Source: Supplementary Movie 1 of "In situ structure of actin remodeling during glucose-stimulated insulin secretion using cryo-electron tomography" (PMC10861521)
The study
The authors use live fluorescence imaging, super-resolution microscopy and cryo-electron tomography to examine actin filaments, microtubules and insulin secretory granules in pancreatic β-cells at low glucose and after high-glucose stimulation.

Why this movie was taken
It is the live-cell view of the response to glucose in INS-1E cells, a rat β-cell line. Green is LifeAct-EGFP (actin filaments); red, labelled "Insulin" in the frames, is NPY-mCherry, a marker of insulin secretory granules. Cells were preincubated in 2.8 mM glucose, then given 16.7 mM glucose. Single merged panel, total internal reflection fluorescence (TIRF) microscopy at 37 °C, showing only about 120 nm next to the ventral membrane, the side touching the dish. The printed clock runs from -50 to 2100 sec, about 5 s per frame (431 frames). High glucose is stated to start 55 s into the recording, so probably near clock zero. The printed scale bar is 10 µm (the supplement's text says 5 µm).

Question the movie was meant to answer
Do the granule and actin signals near the ventral membrane change after high glucose is added, and if so when, where and how?

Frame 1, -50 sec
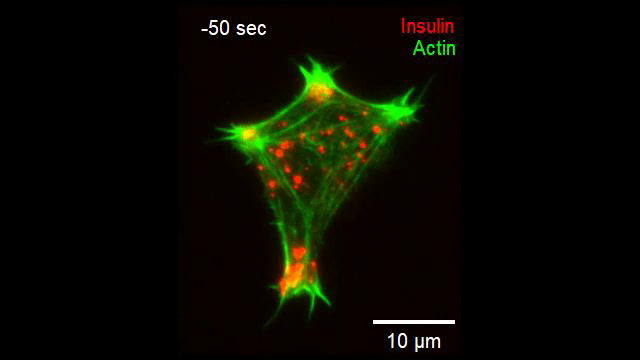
This INS-1E β-cell is resting in low glucose, with secretory granules already near its ventral membrane and a tensed actin network around them. In β-cells generally, glucose metabolism raises ATP, which closes K-ATP channels; the membrane depolarises, calcium enters, and docked granules fuse and release insulin. Cortical actin is thought to act both as a barrier to granules and as a support for their transport and fusion, and it remodels under glucose. The experiment asks whether granule supply and actin at this membrane change together once glucose rises.

At this stage, LifeAct shows dense actin at four corners bearing spiky, filopodia-like protrusions, joined by bundles along concave edges, as expected of a contractile cell pulling between adhesions (not labelled here). Finer bundles cross the interior, leaving actin-poor gaps. NPY-mCherry marks a few dozen separate puncta in the cell body, many between the bundles and some beside or over them, while granules crowd into three of the corners, most heavily at the end of the narrow extension; the fourth is actin-rich but nearly granule-free. The larger spots are probably several granules unresolved by light. Being within TIRF range does not prove docking, and deeper reserves are invisible, so this is the baseline for the ventral pool only.

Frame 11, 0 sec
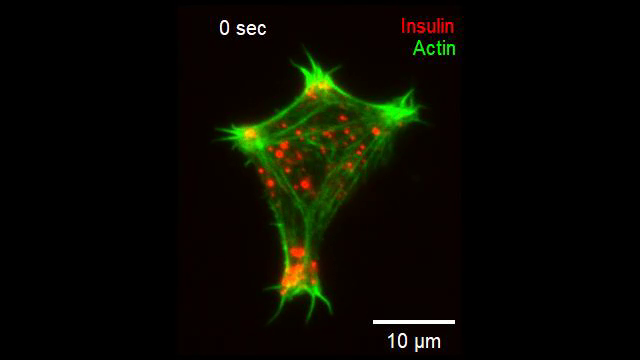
Still essentially in low glucose, the β-cell keeps a steady ventral granule pool on a stable actin scaffold, with local traffic but no net gain or loss. Most NPY-mCherry puncta stay within a fraction of a micrometre of where they were, as expected if they are tethered, docked or caged by cortical actin; this movie cannot separate these. A few are mobile: one large spot in the actin-poor central gap dims, brightens again and ends about 1 µm away. Because it recovers, the dimming probably reflects movement in depth through the evanescent field, or a passing focus change, rather than fusion. Another granule appears beside the left-hand group, then shifts and fades, and the cluster in the upper corner rearranges.

The LifeAct bundles and concave edges hold their layout while filopodia turn over: some at the upper corner lengthen and a thin one at the granule-poor corner disappears. This resting motion is the baseline any glucose response must exceed.

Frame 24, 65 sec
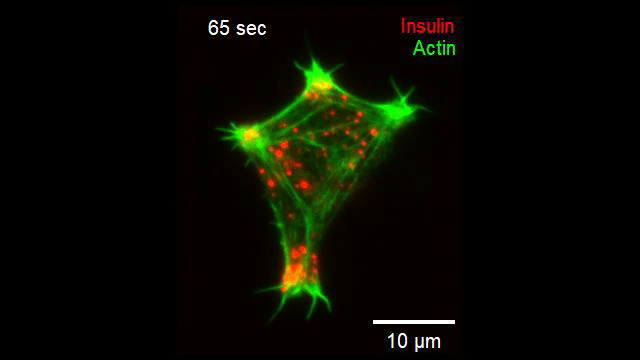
About a minute into the probable high-glucose exposure, the β-cell is moving granules within, and probably into, its ventral zone, most clearly at its left-hand corner. There the NPY-mCherry cluster brightens by about a quarter between 30 and 65 s, while signal across the whole cell rises only about 5%. Puncta also appear in the actin-poor upper interior by 20 s and then separate; by 55 s, others sit below the upper corner and near the granule-poor corner, and both persist at 65 s. One granule enters view in the neck of the narrow extension, where the large upper clump resolves into two spots. These granules could come from deeper in the cytoplasm or from beside the membrane, probably along microtubules (unlabelled) or actin. A brief softening of focus from 10 to 25 s makes small gains in count unreliable, but would not brighten one corner alone.

The LifeAct bundles and concave edges persist, so granules are redistributing without wholesale actin disassembly. The granule-poor corner extends a long new filopodium while the upper corner's longest one fades, resembling resting turnover. In β-cells, metabolism usually takes a minute or more to trigger calcium entry, so this cannot yet be credited to glucose.

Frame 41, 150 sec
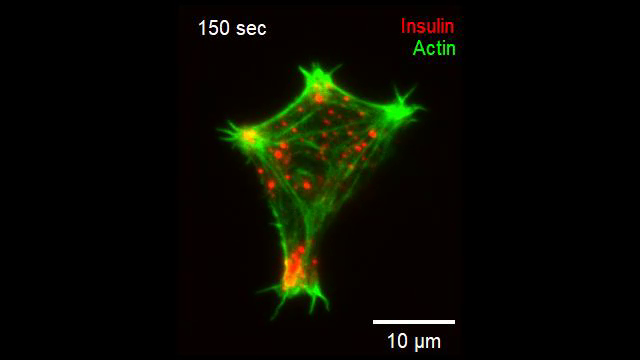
The β-cell is now redistributing granules between ventral sites and reshaping actin locally, with one corner gaining granules as another disperses and no cell-wide loss of either signal. The left-hand corner's NPY-mCherry cluster enlarges until about 90 s and then holds more than a third above its resting level. Meanwhile the upper corner's cluster breaks up: its broad band shrinks by 110 s, the pair beneath it fades, and by 150 s a bright granule spot lies just inside the corner, toward the cell body. This suggests inward transport along with movement in depth, though fusion of some granules is possible. In the narrow extension, the main cluster becomes denser while the row beside it thins to one clear punctum, perhaps by joining the cluster. The granule in the neck is gone by 80 s, by an unknown route.

LifeAct shows a short curved bundle forming by 95 s in the central gap, beside the large granule spot, and persisting. It could be new assembly or a bundle settling into TIRF range. The main bundles hold, and the upper corner's longest filopodium is lost. The timing now allows a glucose-triggered calcium response, but these changes do not demonstrate one.

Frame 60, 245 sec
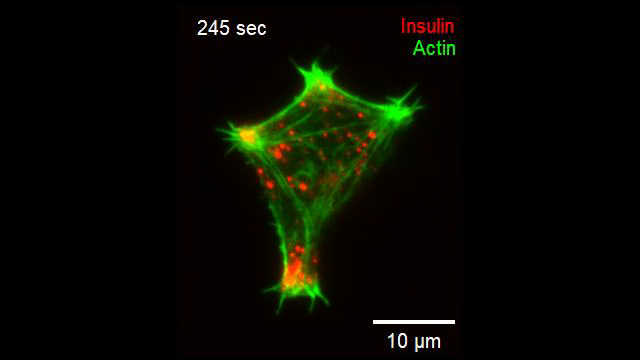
The β-cell is now dispersing some granule clusters while another grows and its actin framework holds, so the ventral pool is being rearranged more than emptied. The bright NPY-mCherry spot inside the upper corner lasts to 180 s, then by 200 s gives way to a short file of smaller puncta, supporting the idea that it held several granules. That corner has less granule signal by 245 s, whereas the left-hand corner gains again after 210 s and stands about half above its resting level. Dispersal and movement out of TIRF depth fit the upper corner's loss best, but fusion of some granules cannot be excluded. The trio below the granule-poor corner spreads into a row along the oblique bundles, perhaps following an unlabelled microtubule or the actin itself. Puncta also separate from the narrow extension's cluster. A persistent NPY-mCherry haze near the converging bundles probably reflects granules lying deeper, since released cargo should diffuse away quickly.

LifeAct's curved bundle in the central gap becomes a denser, loop-like patch, and the upper corner grows longer filopodia. This is local remodelling, with no cell-wide loss of actin and still no demonstrated link to glucose.

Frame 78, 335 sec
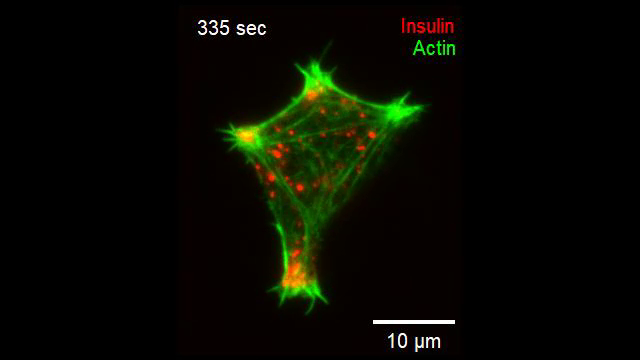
The β-cell is refilling a ventral site it had recently thinned, so granule supply at this membrane runs in both directions. In the upper corner, a small NPY-mCherry spot shifts along the corner's base by 275 s, enlarges by 305 s, and by 320-335 s a broader cluster occupies the opposite side of the base. The same granules may have returned, or new ones may have replaced any that were released; the refilling alone cannot tell. One granule on the adjoining concave edge edges toward the corner and vanishes by 275 s, perhaps joining it.

Another granule appears beside the left-hand bundles by 305 s and persists. The narrow extension's dense cluster loosens, with puncta in its neck, while the row along the oblique bundles thins. Exchange between sites dominates. The cell's summed granule signal is about a tenth below rest, but the number of puncta has not fallen and a long-lasting bright spot dims to a similar extent, so bleaching could explain this decline.

LifeAct's loop-like patch in the central gap fades to a diffuse mesh, so this assembly was transient; it may have disassembled or left TIRF depth. The main bundles persist. A glucose effect remains unproven.

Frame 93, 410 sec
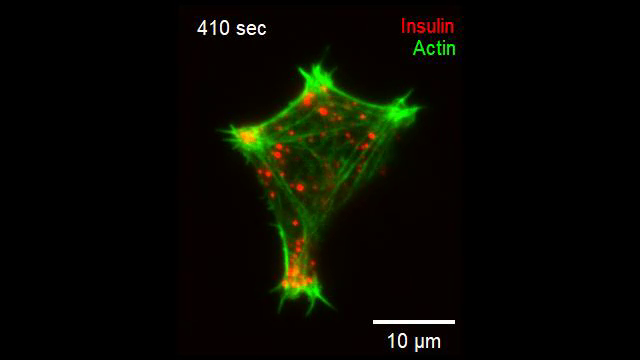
The β-cell keeps granules moving between ventral sites about 400 s into high glucose, and one side of its margin begins to spread. The upper corner's NPY-mCherry cluster spreads along the concave edge by 360 s, regroups at the corner's base by 385 s and forms a broad band by 400 s. Between 405 and 410 s that band shrinks while a dim granule about 2 µm further into the cell more than doubles in brightness. Granules probably left the cluster and joined it, at a speed motor transport could achieve, but a separate granule descending into TIRF range would look similar.

In the narrow extension, the cluster resolves into separate puncta and a loose file fills the shaft toward the neck; unlabelled microtubules are a likely track. The granule ahead of the file was already faintly visible there by 300 s and brightens about threefold between 350 and 370 s while shifting less than 0.5 µm, so it probably settled into TIRF depth rather than running up from the cluster.

LifeAct's main bundles hold, while the margin beside the granule-poor corner advances about 0.5 µm. Traffic therefore does not require wholesale actin loss. Fusion and a glucose effect remain undemonstrated.

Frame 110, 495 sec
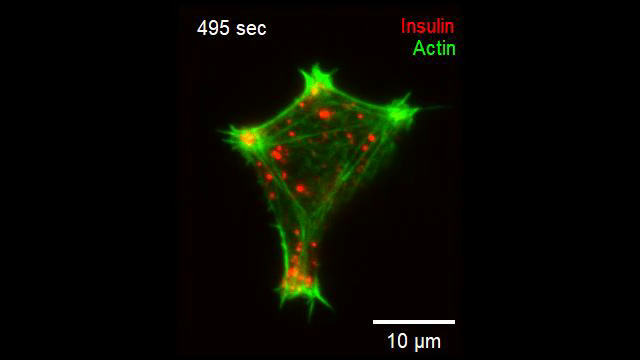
The β-cell now lines granules up along a path across its interior while the margin below its granule-poor corner spreads outward on looser actin. From about 415 to 455 s, small NPY-mCherry puncta form a beaded, curved file about 5 µm long, running from the bright spot inside the upper corner toward the granule-poor corner. It follows no obvious LifeAct bundle, so an unlabelled microtubule is a likely track. By 465 s the puncta nearest the bright spot draw up against it and briefly enlarge it, and the rest of the file disperses by 480-495 s. The upper corner's cluster shrinks, re-forms by 440-450 s, then breaks into small spots by 480 s. In the neck, the leading granule moves about 1 µm back toward the extension, so traffic there is not simply toward the cell body.

LifeAct extends a wispy mesh beyond the parallel bundles of that side, and by 460 s the margin there has advanced nearly 1 µm since 320 s. The outermost bundle frays into the mesh while a neighbouring inner one thickens. Actin signal over the side rises rather than falls, so this is spreading with local rebundling, not net actin loss. One event cannot be assigned to glucose.

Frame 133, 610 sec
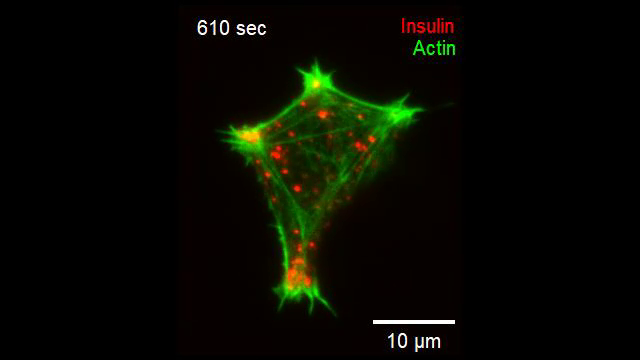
The β-cell is gathering granules at its corners while dim new ones appear along its loosened side, so the ventral pool is still being exchanged. In the upper corner, the NPY-mCherry band at the base at 515 s condenses by 535 s into one compact spot that then sits farther into the actin-rich corner, suggesting outward transport this time. The left-hand corner's cluster broadens, and the narrow extension's cluster tightens. A short file of puncta links the left-hand group to a granule nearer the cell centre from 535 to 590 s, then thins, while a third granule joins the pair near the granule-poor corner by 610 s.

LifeAct shows that side staying meshlike, with its inner bundle less distinct after 570 s, though its total actin signal is not reduced. Faint puncta now dot the mesh and margin; a more open arrangement may be giving granules access, or they may simply be entering TIRF depth. Fine branched filaments also appear in the central gap. Around ten minutes, β-cells generally shift toward sustained secretion that relies on granule resupply, but this movie does not demonstrate fusion.

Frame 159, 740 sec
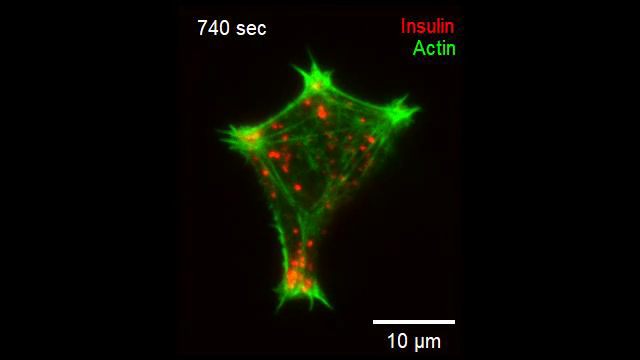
The β-cell is now losing granule signal at two corners and thinning actin bundles across its interior. NPY-mCherry dims gradually in the left-hand and upper corners, while the large interior spots stay bright, which argues against simple bleaching. Granules moving deeper or dispersing would fit; repeated fusion could contribute, but no single release event is resolved. Near the granule-poor corner, the larger spot beside the brightest granule shrinks to a small punctum by 655 s and does not recover, a local loss of unknown route.

Elsewhere granules gather: the one below the left-hand pair enlarges by 675 s, and by 740 s it is a ragged file reaching toward the pair. The pool is therefore still being redistributed.

LifeAct's long bundle spanning the cell fades by 740 s, and the inner bundle on the loosened side splits into thin strands as that margin's mesh recedes. A diffuse patch returns in the central gap from 695 s. Actin loosening now reaches beyond one side, yet edges and corners hold; without a low-glucose control, its link to glucose remains uncertain.

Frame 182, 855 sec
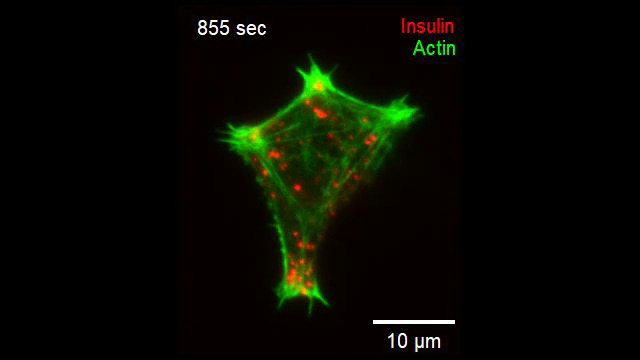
The β-cell is packing granules together at some ventral sites while spreading them at others, and its actin is partly re-bundling rather than steadily disassembling. By 760 s the ragged NPY-mCherry file below the left-hand pair has collapsed into one compact spot, which dims by 855 s. Near the granule-poor corner, a second spot closes on the brightest granule as the lower punctum vanishes, probably by moving less than 1 µm. The large spot inside the upper corner stretches into an oblique chain from about 815 s, again revealing several granules. The narrow extension's dense cluster loosens into separate puncta and the left-hand corner dims further. Granule signal summed over the cell is now about a quarter below rest, with the number of puncta little changed. Bleaching could account for much of this, since a bright spot that stays put in the lower-left interior has dimmed by a similar fraction, but some net loss by fusion cannot be excluded.

On the loosened side, LifeAct shows thin parallel strands re-forming from about 800 s, so the fraying is at least partly reversible. Bundles converging above the neck become more diffuse, while a thin strand still spans the cell, so the earlier fading was incomplete. Edges and corners hold.

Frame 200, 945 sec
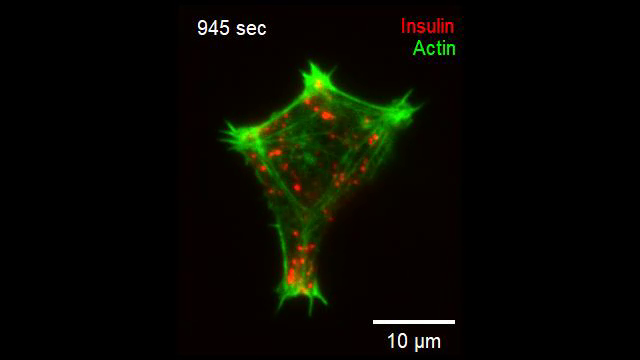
The β-cell is now releasing granules from its left-hand corner into the adjoining ventral zone, which suggests local transport rather than emptying. The NPY-mCherry cluster at that corner's inner side brightens by 900-915 s, sits at the base of the concave edge at 930 s, and by 945 s has dimmed as a file of puncta lines that edge. Motor-driven movement along unlabelled microtubules or the edge actin fits; granules entering TIRF depth could also contribute. The oblique chain inside the upper corner condenses by 930 s into one compact spot, leaving smaller puncta behind it. On the loosened side, a loose group of dim puncta emerges beside the inner bundle by 945 s.

LifeAct bundles sharpen where they meet above the neck, further evidence that loosening is reversible. The central gap holds a compact patch with fine branches, and actin gathers around one granule near the granule-poor corner. This could be a local cage or support, but does not establish fusion.

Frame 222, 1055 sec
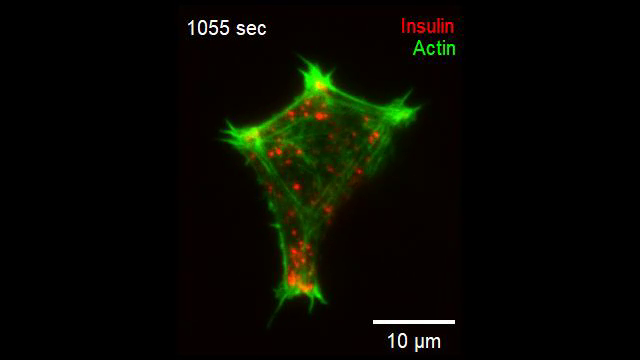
The β-cell is moving granules into its narrow extension and upper corner as groups elsewhere disperse, so its ventral pool remains in exchange. In the extension, NPY-mCherry puncta crowd the shaft and brighten at the tip by 1035-1055 s, partly reversing the earlier spread. Near the left-hand pair, a file of granules forms by 965 s and splits; one granule advances 1-2 µm inward by 1000 s, then stays beside the central actin patch. Transport followed by tethering or caging would fit. The dim group beside the loosened side's inner bundle thins by 980-1000 s, so its arrival was brief; it probably left TIRF depth or scattered, though fusion is possible.

LifeAct bundles above the neck become diffuse again and the central patch thins to a strand. Meanwhile, long filopodia grow from the extension and upper corner. Interior actin is therefore fluctuating within a stable edge framework, still without an established link to glucose.

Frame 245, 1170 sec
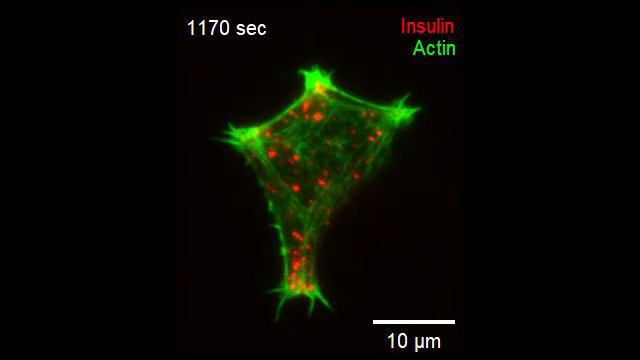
The β-cell is consolidating granules at some interior sites while supplying others, still without clear net loss from its ventral zone. The left-hand NPY-mCherry pair closes into one larger spot by 1110-1130 s, probably clustering rather than granule-granule fusion, which light microscopy cannot resolve. The granule that had stopped beside the central actin patch stays there, and another puncta joins it, consistent with a local capture site. Two puncta persist near the granule-poor corner from about 1110 s. Above the converging bundles, a granule brightens between 1150 and 1170 s while its dimmer neighbour remains visible, so arrival from depth fits better than movement of that neighbour.

In the narrow extension, the tip cluster loosens and a short oblique file lies in the neck by 1170 s, suggesting traffic back toward the cell body.

LifeAct spreads as a finer mesh through the central gap, while the upper corner's long filopodium retracts and the extension fans out several. Edges hold; neither fusion nor glucose dependence is shown.

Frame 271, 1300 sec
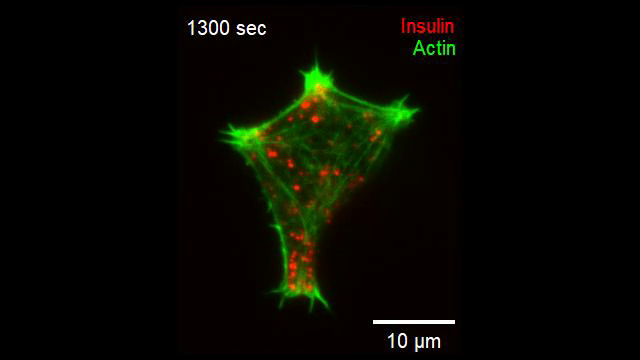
The β-cell is spreading granules into files along its narrow extension and reshuffling clusters in its interior, again without visible net depletion. In the extension, the NPY-mCherry tip cluster opens from about 1235 s into two rows along the shaft's sides by 1280-1300 s. Such alignment suggests linear tracks, probably unlabelled microtubules or the shaft's actin bundles.

The granule spot above the converging bundles advances about 1 µm toward the cell centre by 1235 s, pauses, then becomes two puncta by 1300 s. The left-hand spot also regains two lobes, supporting the earlier reading of clustering rather than granule-granule fusion. Near the upper corner, a group beside the concave edge enlarges by 1215-1235 s. On the loosened side, one granule dims and blurs, then puncta reappear nearby by 1300 s, so depth movement explains this better than fusion.

LifeAct's central patch disperses by 1235 s and finer straight strands span the interior by 1300 s. The granules beside it shift less than 1 µm outward, so any capture there was loose. Edges hold; a glucose effect remains unproven.

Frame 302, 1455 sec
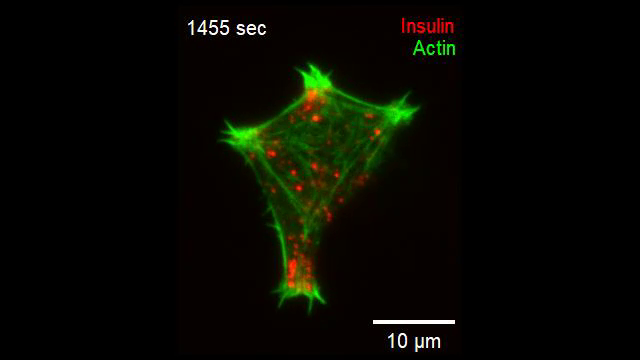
The β-cell is drawing granules toward its upper corner and packing them in its narrow extension, while interior actin re-bundles. In the upper corner, the NPY-mCherry spot beside the concave edge shrinks as a dense band builds at the corner's base by 1430 s, so outward transport is likely, although arrival from depth could add to it. In the extension, one row begins to condense by 1320-1350 s and forms an elongated cluster as the neck group thins by 1430-1455 s, probably partly by movement toward the tip.

The left-hand group holds its place. Inward of it, the spot beside the former central actin patch stretches into a short file by 1350-1380 s; its leading granule has moved about 1 µm inward by 1455 s as the trailing puncta dim. Of the two puncta near the cell centre, the one nearer the left stretches at 1310-1330 s and then shifts about 1 µm toward the upper interior. Transport of individual granules with some dispersal fits both, without excluding fusion.

LifeAct bundles sharpen toward their convergence from 1405 s, and a transient diffuse patch in the upper interior gives way to curved strands. This again supports reversible remodelling, without net granule depletion over this interval or proven glucose dependence.

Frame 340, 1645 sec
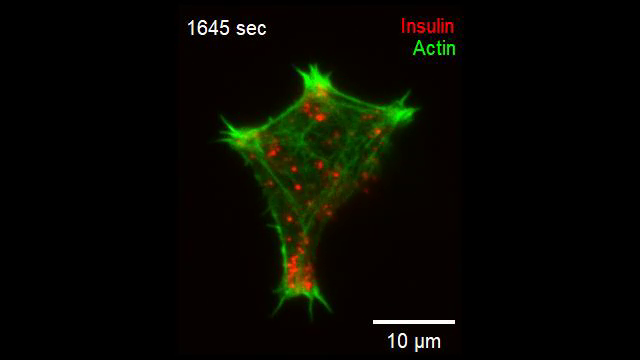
The β-cell is dispersing granules from two corners while others settle in its interior and neck, so the ventral pool is still exchanging without clear net depletion. In the left-hand corner, a bright NPY-mCherry spot appears by 1485 s, stays through 1550 s and is gone by 1580 s. The left-hand granule group enlarges only at 1645 s, so a direct transfer is unproven. The upper corner's dense band fades from about 1550 s, leaving separate puncta beneath it; dispersal or depth movement probably dominates, though fusion could contribute. The spot near the central gap blurs from 1485 s, then is compact again by 1580 s, which favours movement in depth over release. A granule enters the upper neck by 1580 s and stays, while the extension's elongated cluster loosens into puncta.

LifeAct's inner bundle on the loosened side frays into a broad mesh by 1615-1645 s, and curved strands now enclose an actin-poor gap in the upper interior. Edges hold, so remodelling remains local, and its glucose dependence unproven.

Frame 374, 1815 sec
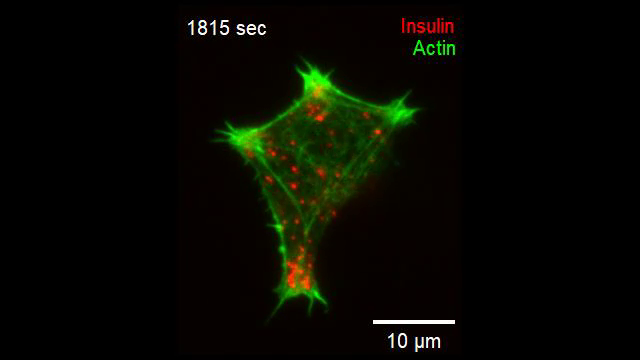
The β-cell is lifting or drawing back one stretch of its loosened side while granules spread through the interior, so the granule loss there looks more like movement out of TIRF depth than secretion. NPY-mCherry puncta along that margin keep shifting until about 1775 s, then dim within roughly 50 s and are mostly gone by 1815 s. At the same time the LifeAct edge nearest the granule-poor corner recedes by about 0.7 µm, though the rest of the margin stays in place. A soft granule haze remains along the margin, as expected of granules lying deeper. Fusion of some granules remains possible.

Elsewhere, the left-hand group thins to a small pair as a punctum appears inward of it by 1730 s and persists, probably through dispersal. A granule between the left bundle and the cell edge brightens by 1700 s and stays, and another appears near that bundle's inner end by 1760 s. The neck granule becomes two by 1700 s, and these then separate, while the extension's puncta pack into denser clusters by 1815 s.

LifeAct shows the left bundle sharpening and straight strands re-forming on the loosened side's inner part by 1760 s, as the curved strands around the upper gap become diffuse. Actin is rebundling behind the receding stretch, with no proven glucose dependence.

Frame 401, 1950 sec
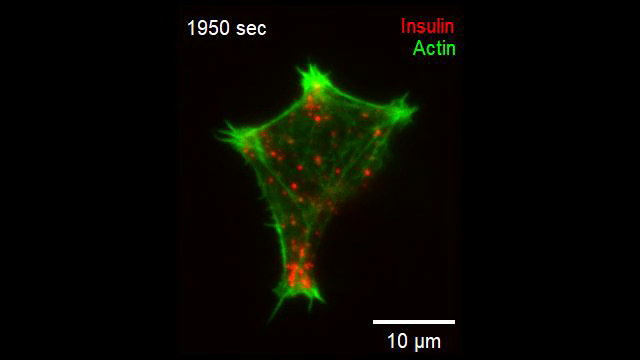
The β-cell is rebuilding actin on its loosened side and bringing granules back into view there, so the earlier withdrawal was reversible. The LifeAct edge near the granule-poor corner returns to its former place by about 1870-1900 s, and strands spread outward from the inner bundle to form a parallel set by 1905-1930 s. A NPY-mCherry punctum lights up beside them at 1910 s, fades by 1925 s, and a brighter one appears within 1 µm at 1945 s and stays bright at 1950 s. This flicker suggests one granule or small cluster moving in and out of TIRF depth, or two arriving in turn; a fast lateral move could be missed. The returning edge favours temporary membrane lifting over lasting retraction.

In the interior, the large central granule spot elongates by 1860 s, and by about 1925 s a smaller, compact spot sits about 1.5 µm toward the upper corner, consistent with transport of a cluster that shed granules. The upper corner's group draws into a file, and puncta extend from the narrow extension into its neck. The left bundle softens again while the other edges hold. Granules remain in exchange, with no proven glucose dependence.

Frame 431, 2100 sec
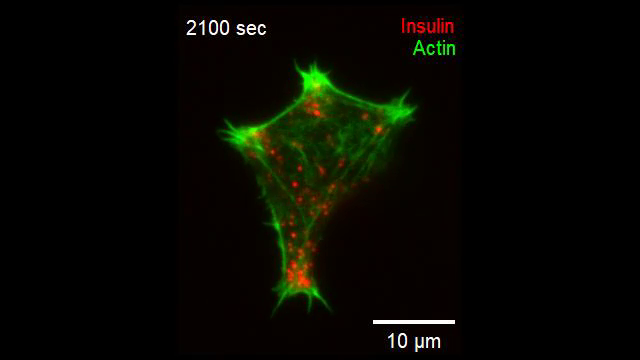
The β-cell ends the recording still exchanging granules between sites and remodelling interior actin. The NPY-mCherry punctum on the loosened side stays bright until 1960 s, then drops to under half its brightness by 1965 s, leaving only dim puncta within about 1 µm. A loss this quick could be a cluster breaking up, a jump out of TIRF depth or fusion; one frame every 5 s cannot separate these. Beside the brightest granule near the granule-poor corner, a second lights up at 2020 s and is gone by 2075 s. Where the bundles converge above the neck, granule haze resolves into distinct puncta from 2025 s, suggesting descent from deeper cytoplasm, while others spread along the neck as the extension's tip stays packed.

LifeAct's loosened-side bundles splay into a mesh by 2000-2025 s, then partly re-form strands. An actin patch in the upper interior and a curved strand nearby build from about 2025-2050 s and persist.

Across the recording, corners and concave edges largely hold while interior actin fluctuates. The number of puncta is much the same as at rest, but summed granule signal is about a third lower and LifeAct about a quarter lower. Bleaching could explain both, so whether supply balances any secretion remains a guess.

